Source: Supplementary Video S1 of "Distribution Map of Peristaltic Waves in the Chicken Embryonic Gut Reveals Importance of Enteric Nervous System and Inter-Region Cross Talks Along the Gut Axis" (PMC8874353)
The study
The authors dissect the gut, from duodenum to cloaca, out of chicken embryos, pin it loosely in a dish of warm medium (38.5°C), film its spontaneous movements, and use kymographs to map where peristaltic waves start and how they travel along the gut axis at different ages. There is no food in these guts.

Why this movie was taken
It is part of the basic description of normal, untreated gut movements. It shows a stretch of jejunum at embryonic day 12 (E12), in one panel, through a stereomicroscope after 10 min of rest. There is no fluorescent marker; the gut is the pale blue tube on a dark background. The white arrow was added by the authors to point out a site of interest. Images were taken at two frames per second; the clock (min:sec) runs from 00:00 to 03:25, and the movie is labelled ×20. No scale bar is seen, and which end is oral is not marked.

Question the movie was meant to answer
Does this stretch of gut contract, where do contractions begin, and how, if at all, do they travel along the tube?

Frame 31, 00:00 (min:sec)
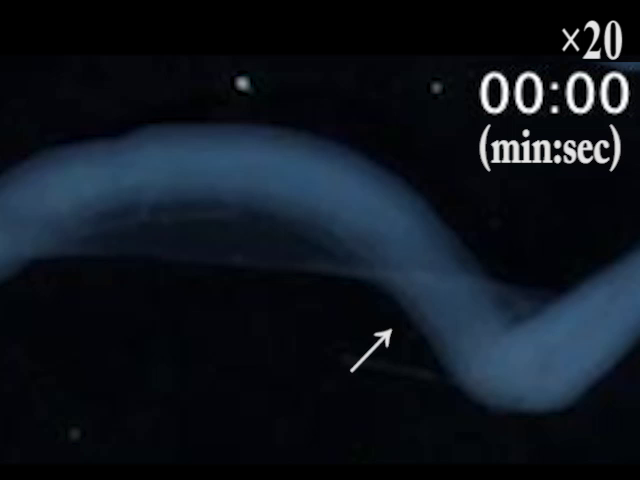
This is a loop of embryonic jejunum, a muscular tube still carrying its mesentery, the thin veil that spans the concave side of the arch and probably carries the fine strands seen there as vessels. The wall has an inner epithelium, surrounding mesenchyme, a ring of circular smooth muscle, a younger longitudinal layer and a network of enteric neurons. When circular muscle cells depolarise and take in calcium, actomyosin shortens them and the ring narrows. If excitation passes to neighbouring cells, the narrowing travels as a wave. Other work in chick embryos indicates that waves before about E14 are largely myogenic and need little neural input, with interstitial cells of Cajal taking up pacing as they mature; E12 sits before or near that transition. With no food to stretch the wall, any contraction here must be spontaneous. The movie asks whether contractions start at fixed or scattered sites, and whether they spread one way or both.

At 00:00 the gut looks mostly relaxed: its calibre is fairly even, with no deep ring, including at the arrowed stretch. A slight step in the outer wall of the arch could be a shallow contraction or just a bend; one frame cannot decide. The sharp kink beyond the arrow looks like folding of the loop, not constriction.

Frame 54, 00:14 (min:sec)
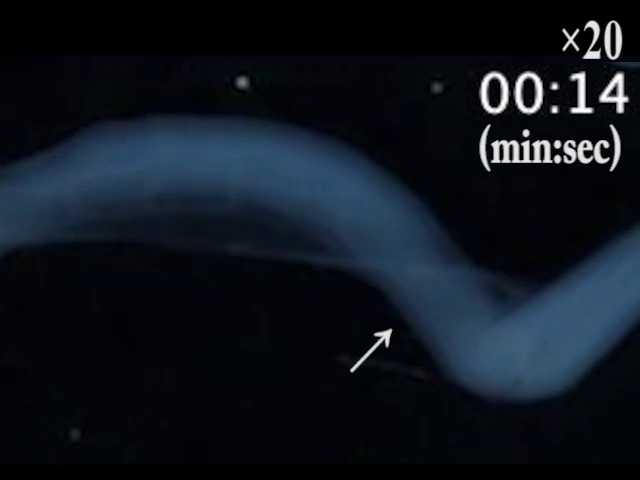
The circular muscle is probably contracting in the arch limb farther from the arrow. The outer-wall step moves along the arch away from the arrowed stretch, and beyond it the tube becomes slimmer and its shoulder more distinct by 00:14. This makes a shallow contraction more likely than the fixed bend I allowed for at 00:00. The shift builds over several seconds, which fits slow spread of excitation from one circular muscle cell to the next, but calcium and voltage are not visible here. Its origin is unclear, since the step was already there at the start, and with the oral end unmarked its direction cannot be called oral or anal.

The whole loop, with its mesentery and the kink, also rises while specks in the dish stay put, so forces along the loosely pinned gut are displacing it. Active lengthwise shortening is not the likeliest cause, because longitudinal muscle is barely formed in chick intestine at this age (PMC12680748). In other chick gut, at E12 too, circular contraction makes a segment both thinner and longer (PMC8206791), so lengthening or refilling of segments, perhaps partly outside the view, may move the loop. The arrowed stretch moves with it but forms no clear ring, so no contraction has evidently begun there yet.

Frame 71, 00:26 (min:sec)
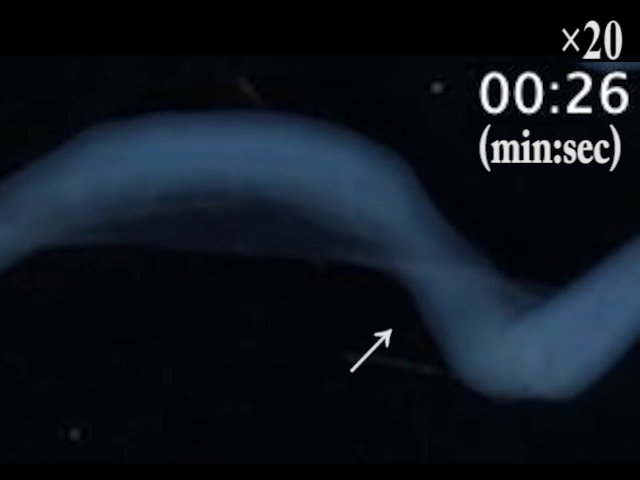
The circular muscle now contracts in the arrowed stretch. From about 00:21 the limb between the arch and the kink slims, and by 00:26 it forms a distinct waist, with a sharp shoulder where it meets the still-wide crest. Bending alone would be less likely to narrow the tube like this. No narrowing crosses the crest first, so the ring probably starts locally, although mechanical pull from the neighbouring contraction could have helped trigger it.

The shoulder shifts up toward the arch over the last few seconds, while the limb as a whole drifts the other way. This suggests the contraction is spreading toward the crest as excitation recruits neighbouring muscle cells. Whether it also spreads toward the kink is not yet clear. The outer wall at the bottom of the kink begins to flatten at the very end, too slightly to call a contraction.

Meanwhile the step in the far limb smooths out, so that earlier contraction has either relaxed or moved out of view. It was travelling away from the arrowed site, so it could be the tail of an earlier wave from here just as well as a contraction that started elsewhere; one start cannot decide between them.

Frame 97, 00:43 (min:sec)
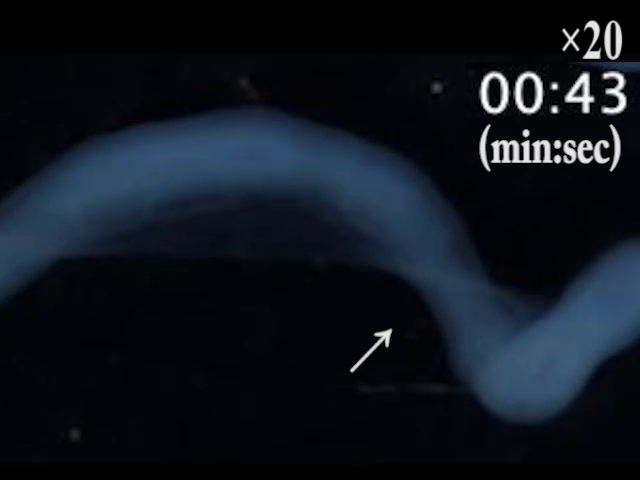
The arrowed contraction is now travelling through the circular muscle, most clearly toward the arch. The shoulder where slimmed gut meets wide gut climbs from the arrowed limb onto the crest by about 00:35 and nears the arch's top by 00:43, leaving the tube behind it narrower. This advance of about one and a half tube widths in 17 s suits muscle cells exciting their coupled neighbours in turn, though neural involvement is not excluded.

The contraction probably spreads the other way too. A second shoulder forms on the arrow side around 00:32 to 00:35 and closes on the kink, suggesting one site sending waves in both directions. This evidence is weaker, because the kink itself is sharpening and shifting.

Beyond the kink, circular muscle contracts as well, probably from a start of its own. The outer wall there is already notched by about 00:30, only a few seconds after the arrowed start and while the descending front is still roughly two tube widths short of it. A wave at the pace seen on the arch could not have covered that distance in time. The notch deepens into a waist and moves outward, away from the kink, by a little under one tube width by 00:43. Overlapping gut still hides the fold, so a faster link between the two places, electrical or mechanical, cannot be ruled out. Relaxation at the arrowed site is not yet clear.

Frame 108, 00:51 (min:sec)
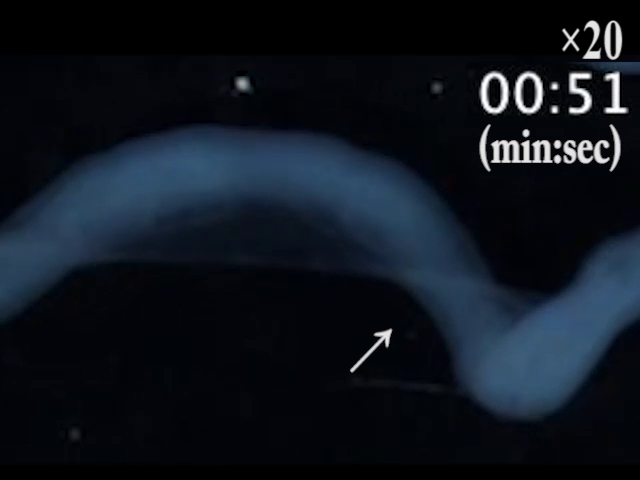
The contraction wave has now crossed the top of the arch. The wide-to-slim shoulder moves from just arrow-side of the top onto the far slope, and the crest behind it becomes lower and a little slimmer. It covers a little under one tube width in 8 s, close to its earlier pace. That steadiness fits circular muscle cells recruiting their coupled neighbours in turn, although the arch also sinks and changes its bend, so the pace is approximate.

Beyond the kink, the waist deepens and moves farther from the fold, with a distinct shoulder ahead of it by about 00:47, nearing the edge of view by 00:51. This is a second travelling front in circular muscle. Because its notch formed before the arrowed site's descending front could have reached it, the two outward-moving fronts more likely come from two starts than from one wave that rounded the fold, though the fold itself is hidden.

The arrowed limb looks slightly fuller, so its muscle may be starting to relax behind the departing fronts; the changing bend leaves this uncertain.

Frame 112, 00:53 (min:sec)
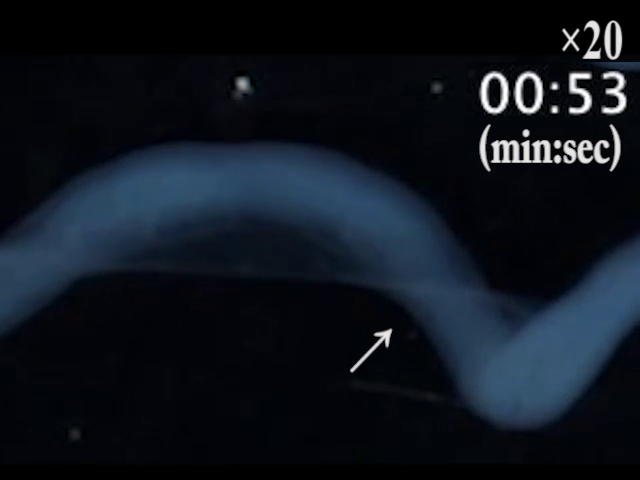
The contraction near the top of the arch now looks like a moving ring rather than a spreading zone of shortened muscle. The tube at the faint outer-wall dip is about 15% narrower than when relaxed, while the arrow-side crest behind is regaining width, which suggests that circular muscle is relaxing behind the front as muscle ahead stays uncontracted. Such trailing relaxation would fit calcium being cleared from cells excited earlier, though calcium is not seen. The ring is shallow, and a change of bend may add to the dip. The front itself advances little in these 2 s.

Beyond the kink, the shoulder slips away at the edge of view. The limb next to that edge becomes slimmer while the gut closer to the kink refills, so the second front is moving on and leaving the view, with muscle relaxing in its wake; it is not simply relaxing in place. The arrowed limb also looks fuller than it did at 00:51.

The whole loop and mesentery sink while specks in the dish stay still. This fast shift is probably a change in pull along the loosely pinned gut as contracted regions move or relax, and is not itself a travelling wave.

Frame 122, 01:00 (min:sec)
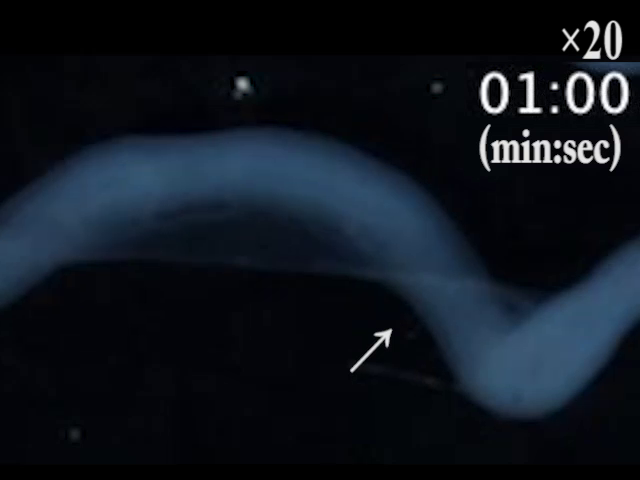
The contraction front keeps travelling down the far side of the arch. The faint outer-wall dip seen at 00:53 becomes clearer and moves away from the arrowed stretch, covering a little under one tube width by 01:00, with the still-unrecruited shoulder retreating ahead of it. The mesentery's junction with the gut moves the same way but much less, so drift explains only part of this. The pace matches the earlier crossing, as expected if circular muscle cells keep exciting coupled neighbours without much loss.

Behind the dip, the arrow-side crest becomes smoothly rounded, which strengthens the case for a moving ring with muscle relaxing in its wake. The ring is shallow, however, and bending still contributes to the profile.

The whole arch rises again, with a smaller lift at the kink, reversing the earlier sinking; pull along the loosely pinned gut has probably shifted once more. No new ring has clearly begun at the arrow, so that site has not yet shown a repeat.

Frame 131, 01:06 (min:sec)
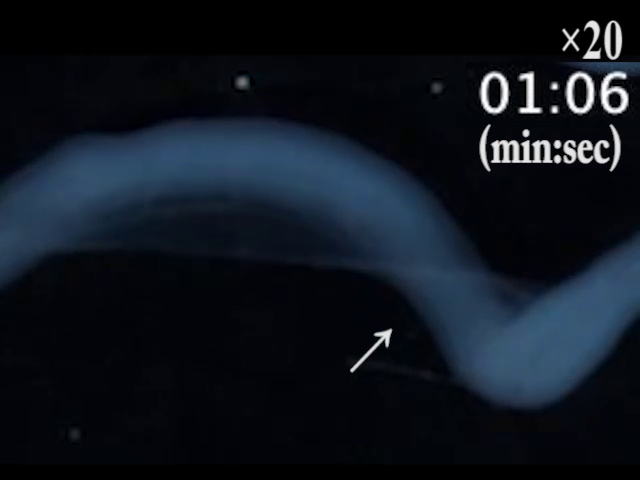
The contraction ring keeps moving down the far side of the arch, away from the arrowed stretch, and is now better defined. The outer-wall dip sharpens between a distinct shoulder of unrecruited gut ahead and a smoothly rounded crest behind, and both dip and shoulder advance by roughly half a tube width in 6 s. The mesentery's junction with the gut shifts the same way by only about a third as much, so the wave is crossing tissue and not just being carried by it. After allowing for this drift, its pace is similar to or slightly slower than before. The sharper dip suggests that circular muscle cells are still exciting their neighbours without obvious loss of strength. The inner wall shows no matching notch, so the ring is shallow or partly masked by the bend and mesentery.

The arch and kink continue to rise, probably under the same pull along the gut. The arrowed limb forms no new waist, so its muscle is still between contractions, whether refractory or simply not triggered.

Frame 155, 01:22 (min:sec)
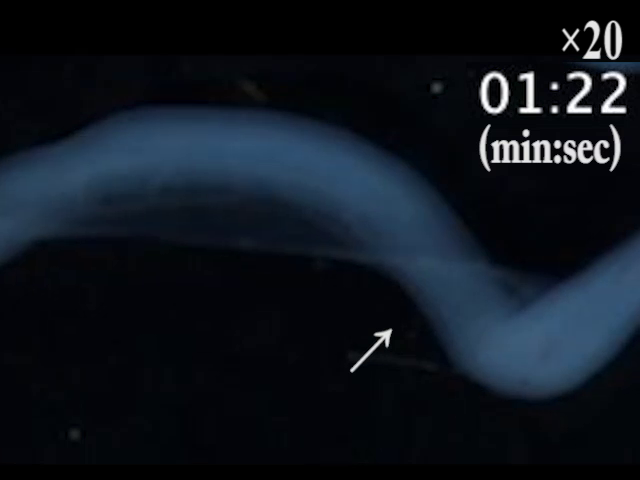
The contraction ring continues down the far side of the arch and is probably leaving the view, so the wave begun near the arrow has crossed this whole visible limb. The outer-wall dip moves away from the arrow by nearly one tube width in 16 s, while the mesentery's junction with the gut shifts much less. That is slower than the crossing of the crest, so the steady pace I described earlier did not last. Excitation may be reaching less excitable muscle, although the rising, bending arch makes speed hard to read.

The shoulder ahead flattens toward the edge of view by 01:22, as the dip opens into a longer slope. Behind it, the rounded crest follows the ring until about 01:17, then nearly stops. Circular muscle may therefore be staying shortened over a longer stretch, or a changing bend may mimic this.

The arch keeps rising, probably under continued pull. The arrowed limb shows no new waist, so the site remains quiet about a minute after its contraction began.

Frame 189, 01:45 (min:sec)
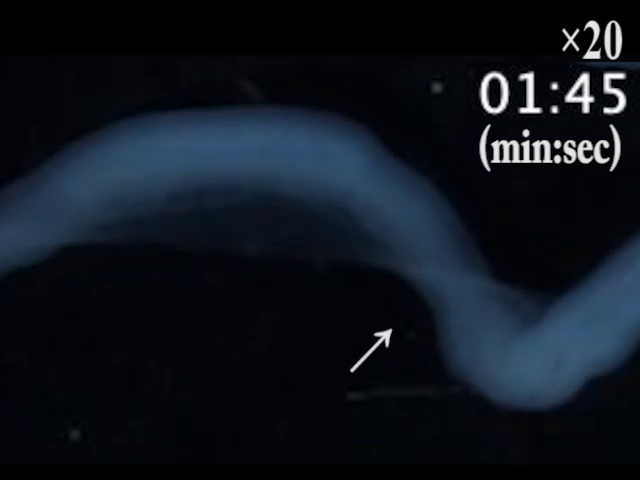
The circular muscle in the arrowed limb is contracting again, so this site is a recurrent starting point. The limb slims from about 01:31 and forms a distinct waist by 01:45, roughly 70 s after the first contraction began. No ring enters from the arch beforehand, suggesting that local muscle regains excitability and fires spontaneously, though a pacemaker role for interstitial cells of Cajal cannot be tested here.

The waist now lengthens both ways. One shoulder climbs toward the crest while the other descends toward the kink, moving farther than the kink itself sinks. Two-way spread, uncertain the first time, is clearer now, as expected if muscle cells excite coupled neighbours on either side.

Beyond the kink, the outer wall is notched from about 01:33, within a few seconds of the arrowed start, and the notch moves outward by about half a tube width by 01:45. It forms well before the descending front could arrive, so muscle there again seems to start on its own, almost in step with the arrowed site; folding could still shape the notch. The earlier ring has left the far limb's visible part.

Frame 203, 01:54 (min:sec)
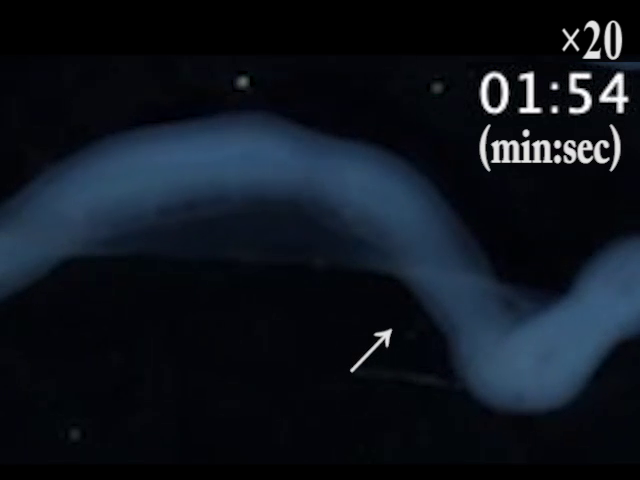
The second contraction is spreading from the arrowed site as a two-way wave through the circular muscle. Toward the arch, the wide-to-slim shoulder moves onto the crest by a little under one tube width in 9 s, close to the first wave's pace there. The nearby mesentery attachment hardly shifts, so excitation is crossing tissue. Behind this front a shallow dip opens and the arrow-side crest becomes rounder and fuller, as if muscle excited earlier is already relaxing. The repeat of route and pace suggests the same coupled muscle is being recruited again.

The opposite front descends toward the kink, narrowing the gut just above it while the kink itself stays nearly in place. Beyond the kink, the notch becomes a true waist with a distinct shoulder by 01:50, which moves outward. A full, rounded segment still lies between these two narrowed zones, strengthening the case for a separate start beyond the kink, although overlap hides part of the fold.

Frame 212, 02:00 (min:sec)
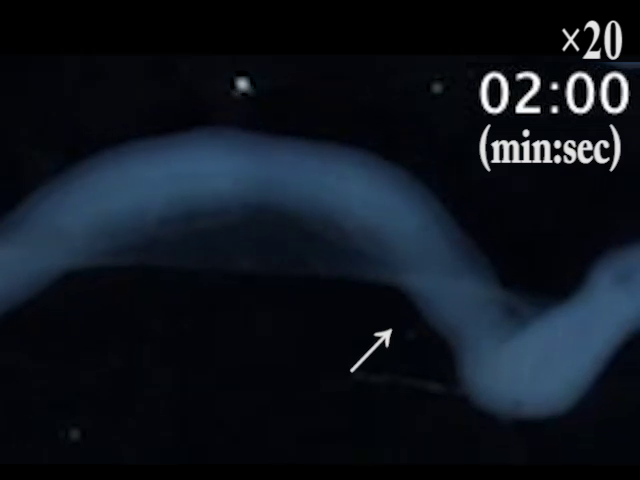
The second contraction is crossing the top of the arch, as its circular muscle is recruited in turn from the arrowed side. The wide-to-slim shoulder moves roughly half a tube width or slightly more onto the far slope in 6 s, about its earlier pace, while the mesentery's far attachment barely shifts along the gut. The outer wall at the top sinks more than the inner wall, so the tube is truly narrowing there. Behind the front the arrow-side crest sinks less and stays rounded, which fits relaxation in the wake.

The arch also sank when the first wave crossed here, about 70 s ago, matching the interval between the two starts. This links the sinking more closely to the wave than I suggested at 00:53, although pull along the loose gut probably still contributes.

Beyond the kink, the shoulder steepens and shifts slightly outward, so that separate contraction is probably still advancing. The arrowed site is now refilling as its muscle relaxes, about 30 s after it began to contract, while the gut just above the kink, reached later by the descending front, remains slim. Relaxation thus appears to follow the same order as contraction.

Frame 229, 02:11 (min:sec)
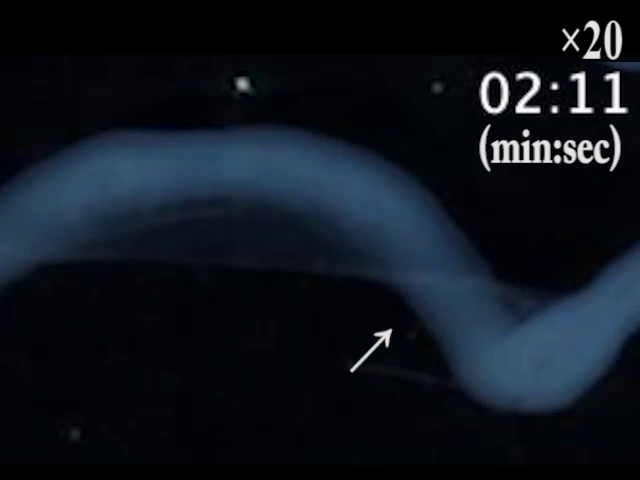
The second contraction now looks like a moving ring as it travels down the far side of the arch, with circular muscle recruited ahead and probably relaxing behind. The unrecruited shoulder retreats by about one and a half tube widths in 11 s, while the mesentery's attachment shifts only about a quarter as far, so the wave is again crossing tissue. A dip opens behind the shoulder from about 02:06, and the arrow-side crest stands up rounded again.

The arch sinks until about 02:04, then rises, repeating the first wave's sequence roughly 70 s later. This ties the movement to wave passage, probably as pull or bending changes when muscle shortens and then relaxes.

Beyond the kink, the shoulder slips out of view within 2 s, but the contraction behind it has not ended: the gut next to the edge of view is still narrow at 02:11, while the gut nearer the kink widens. The front has therefore moved on and its narrowed muscle is following it out. Just above the kink the gut also looks fuller and its step softens, suggesting early relaxation. No front visibly rounds the fold, so passage across it remains unproven.

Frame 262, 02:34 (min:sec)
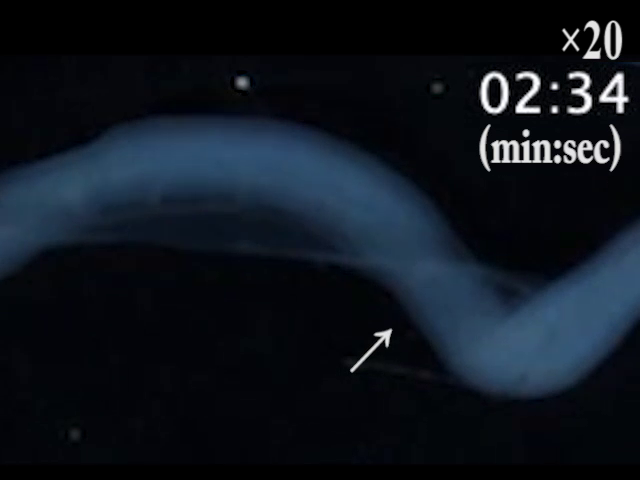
The second contraction ring travels down the far side of the arch and fades toward the edge of view, repeating the first wave's route. The outer-wall dip retreats from the arrow by roughly one tube width in 23 s, while the mesentery attachment mostly rises with the gut, so the ring is still crossing tissue. It is clearly slower than at the crest, as the first wave was here. Two waves slowing in the same place suggests a lasting local property, such as weaker coupling or less excitable muscle, although bending still blurs the speed.

Behind the ring the crest stays full and rounded, as expected if its circular muscle has relaxed. Ahead, the unrecruited shoulder flattens and by 02:34 a slimmer slope meets the crest at a step.

The arch and kink rise again, as after the first wave. The arrowed limb shows no definite new waist about 60 s after its second start; any slight slimming at the end is indistinguishable from bending. Beyond the kink, no new notch forms.

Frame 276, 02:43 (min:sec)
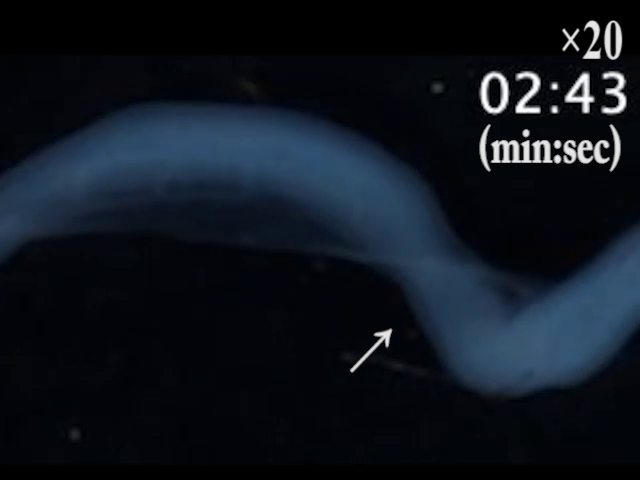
The arrowed site is starting a third contraction. Both walls of the limb close in on each other from about 02:39, and by 02:43 a waist lies below a new shoulder on the outer wall. Opposing walls converging indicates that circular muscle is shortening, which bending alone would not do. This start comes about 70 s after the second, as that did after the first, so local tissue seems to recover and fire at a nearly steady interval; whether muscle cells or interstitial cells set it remains hidden. Spread is not yet clear.

Just beyond the kink, the outer wall flattens and begins to notch at almost the same time, before any front descends from the arrowed limb. A second site therefore seems to fire in step with the first for the third time, though folding could contribute to the notch.

In the far limb the step smooths into an even slope, so the old ring is leaving or relaxing. The movie opened with the same sequence, so that first step was probably the tail of an earlier wave from the arrowed site.

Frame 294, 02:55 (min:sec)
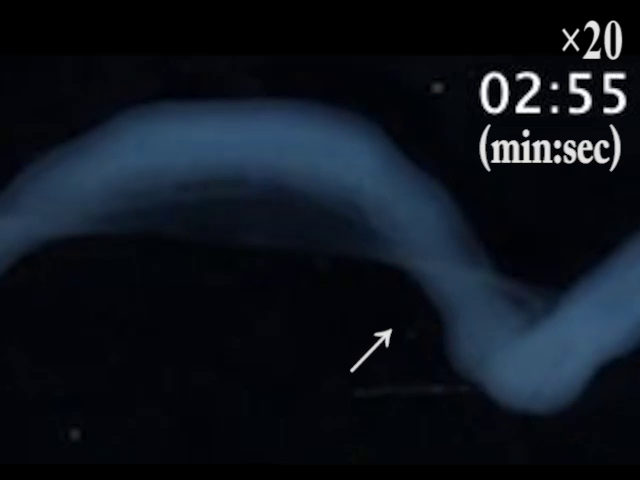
The third contraction is spreading both ways from the arrowed site, as circular muscle there recruits its neighbours. Toward the arch, the wide-to-slim shoulder climbs from the upper limb onto the crest, a little under one tube width in 12 s, while the nearby mesentery attachment barely shifts. From about 02:53 the outer wall swells slightly behind this front, suggesting that muscle excited earlier is relaxing, as in the second wave.

The opposite shoulder becomes distinct by about 02:49 and descends, moving farther than the kink itself, so more than sagging is involved. Beyond the kink, the notch deepens into a waist with its own shoulder while a full segment still separates it from the descending front. The notch travels outward along the wall by a little under one tube width, several times farther than the kink shifts in that direction, so this contraction too is spreading through muscle and not just being carried along. This repeat supports a second starting site nearby, although the fold could hide a link. The repeated site, route and pace suggest a stable local rhythm.

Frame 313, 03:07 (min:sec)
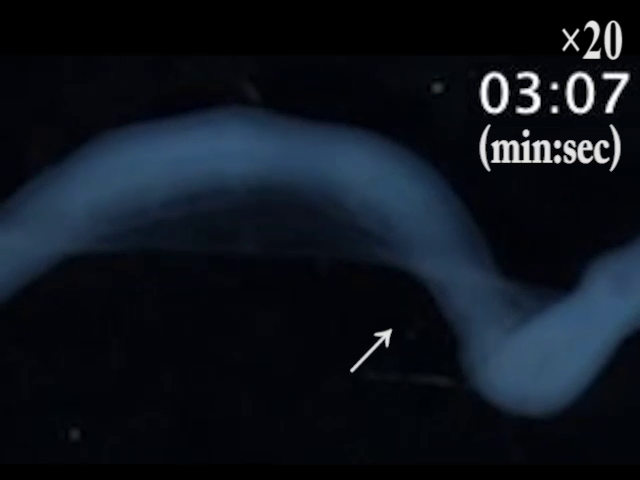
The third contraction is crossing the top of the arch as a moving ring, about 70 s after the second did. The wide-to-slim shoulder moves roughly one and a half tube widths from the arrow-side crest past the top in 12 s, close to the earlier pace, while the mesentery's far attachment barely shifts along the gut. Circular muscle is therefore being recruited in turn. From about 03:01 a shallow dip opens behind the shoulder and the arrow-side crest fills out, so relaxation is probably following excitation. The arch's far slope sinks again, as in the earlier crossings.

The opposite front nears the kink: the gut just above it slims as its inner wall draws in, with the kink itself nearly in place. Beyond the fold, a sharp step appears by 03:03 and then shifts only slightly outward. The bend segment stays full, so there is still no visible passage around the fold. Repeated timing on both sides suggests linked or similarly paced sites; the movie cannot separate these.

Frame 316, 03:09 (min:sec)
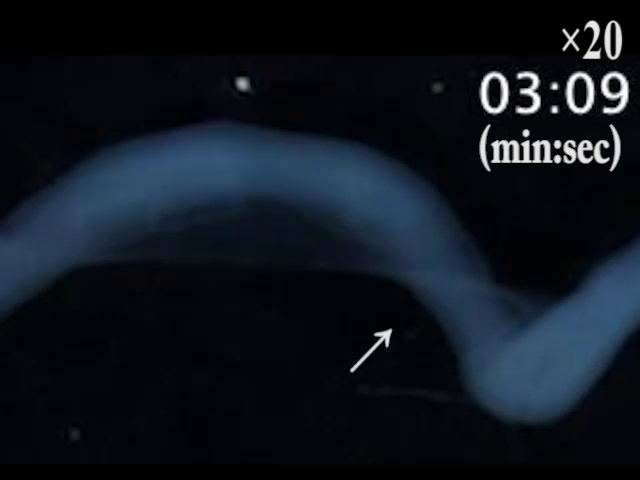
The third contraction ring keeps moving through the circular muscle just past the top of the arch. Its wide-to-slim shoulder retreats from the arrow by roughly a quarter of a tube width in 2 s, about its earlier pace, while the mesentery's far attachment does not move with it. The dip behind stays shallow and the arrow-side crest remains rounded.

Beyond the kink, the sharp step softens into an almost straight wall within these 2 s. The gut next to the edge of view becomes slimmer as this happens, so the still-wide tissue ahead of the step is being recruited or carried out of view; muscle relaxing in place would have widened the gut instead. The front is leaving the view, as it did near 00:53 and just after 02:00.

At the same time the arch and mesentery sink quickly, the kink less so. The arrowed limb begins to look fuller. In each cycle three things come together at about this point: the arch front passes the top, the arrowed site starts to refill and the outer front reaches the edge of view. Any of these could change length or pull along the loosely pinned gut and let the arch drop, and the movie cannot separate them.

